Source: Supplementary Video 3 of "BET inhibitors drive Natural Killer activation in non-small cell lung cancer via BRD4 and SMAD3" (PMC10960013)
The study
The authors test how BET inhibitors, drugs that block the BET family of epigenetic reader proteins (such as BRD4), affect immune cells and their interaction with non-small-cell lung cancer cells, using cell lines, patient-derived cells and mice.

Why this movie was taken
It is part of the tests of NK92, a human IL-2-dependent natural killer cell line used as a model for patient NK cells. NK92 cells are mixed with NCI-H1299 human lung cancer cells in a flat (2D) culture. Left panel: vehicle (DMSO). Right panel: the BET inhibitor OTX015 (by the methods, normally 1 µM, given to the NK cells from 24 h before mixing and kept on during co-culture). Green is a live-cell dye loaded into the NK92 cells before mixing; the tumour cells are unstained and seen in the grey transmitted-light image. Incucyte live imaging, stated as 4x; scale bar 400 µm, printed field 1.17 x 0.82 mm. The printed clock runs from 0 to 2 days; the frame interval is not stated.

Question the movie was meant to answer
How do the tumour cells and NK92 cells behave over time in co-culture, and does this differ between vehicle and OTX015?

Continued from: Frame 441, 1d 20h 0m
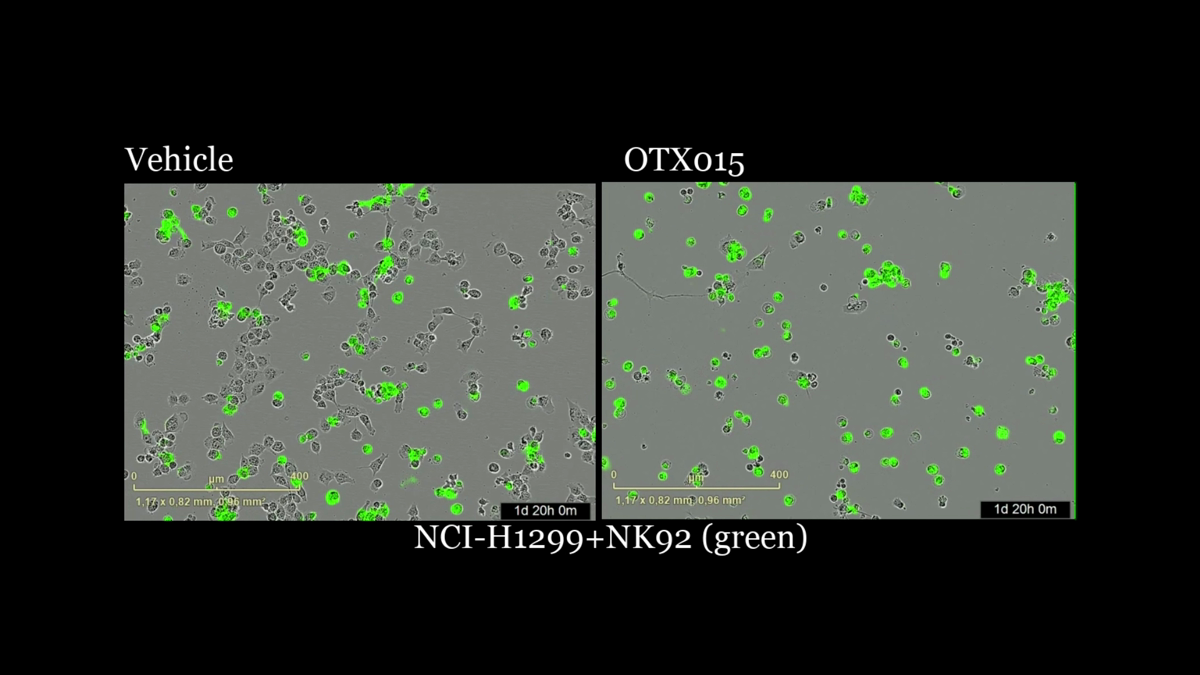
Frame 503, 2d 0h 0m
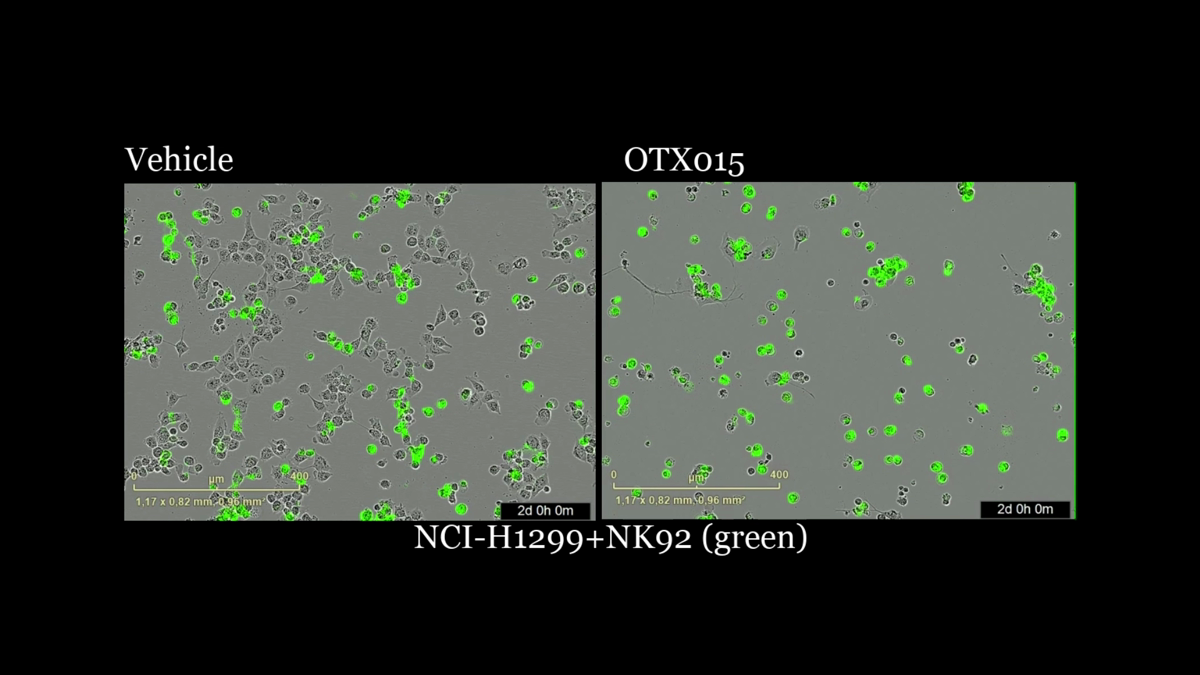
By two days, the vehicle H1299 cells have the upper hand: they pack into flat, cohesive patches with visible nuclei and send pointed processes around NK92 clumps. The area covered by unstained cells has grown from about 27% to 42%. The curved chain breaks up by 46 h and a compact rosette lies near its former site by 48 h, while a long NK streak stretches and then breaks apart. Shape cycling thus continues without clear clearance.

With OTX015, unstained cover has fallen from about 21% to 12%, but the survivors still protrude. The spindle near the branched cell's dyed group remains and flattens into a broad, ragged cell, and its rounded neighbour regains a long tail. A pointed lamella at that group gives way to a fan of fine processes, and a sheet spreads beneath another clump. One isolated, bright cell fades sharply, perhaps through membrane leakage and death.

The tumour disparity fits enhanced NK control or direct drug effects on tumour survival, attachment and growth; a lower start alone does not explain opposite trends. Without a death reporter or tumour-only controls, this movie cannot decide between NK killing and direct toxicity.

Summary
NK92 cells must grip tumour cells and recognise enough activating signal before releasing perforin and granzymes, while H1299 cells adhere, migrate and multiply. Both start mostly round (0 h). In vehicle, tumour cells begin spreading by 2–4 h and by 14 h many are flat or spindle-shaped. They then cycle between protrusion and contraction, linking into temporary chains, often while touching NK92 cells. Unstained cover rises steadily after about 16 h, from roughly 23% to 42% at 48 h, so tumour growth and spreading outpace any killing.

With OTX015, the main loss is early and quiet. Within 8 h about half of the followed unstained round cells, against at most a quarter in vehicle, gain dye where they sit, many after swelling into a balloon around a condensed body. Most of them never move by themselves again. A few tumour cells spread from 2 h onward, contract and re-spread, and from 24 h motile cells gather dyed and dark cells into mixed aggregates. At 48 h unstained cover is about 12%, from 21% at the start, with a few survivors bearing long processes.

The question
The movie answers this partly. The behaviour clearly differs: vehicle tumour cells spread, migrate and expand around NK92 cells, whereas with OTX015 most round cells look dead within 8 h and few adherent cells remain. Dye-positive area doubles in both fields by 14 h, mostly as unstained cells gain dye in OTX015, so the dye cannot be read simply as NK number. The lower treated start does not explain opposite trends. Better NK control with OTX015 fits, but so does direct action on the tumour cells: a related BET inhibitor, JQ1, lowers c-FLIP in H1299 and sensitises it to TRAIL (PMC4741481). About half of the treated cells that gained dye began over 40 µm from any dye-positive cell, but brief contacts between the 2 h images, or with undyed NK cells, would be missed. There is no death reporter or tumour-only control, each condition shows one field, and the cells that ballooned cannot be typed with certainty.

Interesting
1. Ballooning comes before dye. It is seen in many OTX015 cells at 2–8 h, and in one vehicle cell that swells at 38 h and holds a dye-filled condensed body by 42 h. The order is fairly sure; membrane failure with uptake of leaked dye is a guess. NK cells can kill epithelial targets by a necrotic route with large blebs and leakage (PMC8323222). A nuclear tumour label plus an impermeant death dye in another colour would test it.

2. The death-like wave almost stops after 8 h, while some treated tumour cells keep motile for two days under contact. They could be resistant cells, or the ones that attached before being hit. The plateau is fairly sure, the cause is not. Tumour cells alone with drug, NK92 cells pretreated then washed, and tumour cells allowed to attach first would separate direct toxicity, NK attack and attachment.

3. Dyed round cells that had been still for more than a day are swept into clusters at 30–38 h and carried tens of micrometres by motile cells. What looks like NK clumping may partly be the collection of dead cells by surviving tumour or NK cells. The sweeping is sure; the carrier is not. Separate long-term tumour and NK labels would identify it.

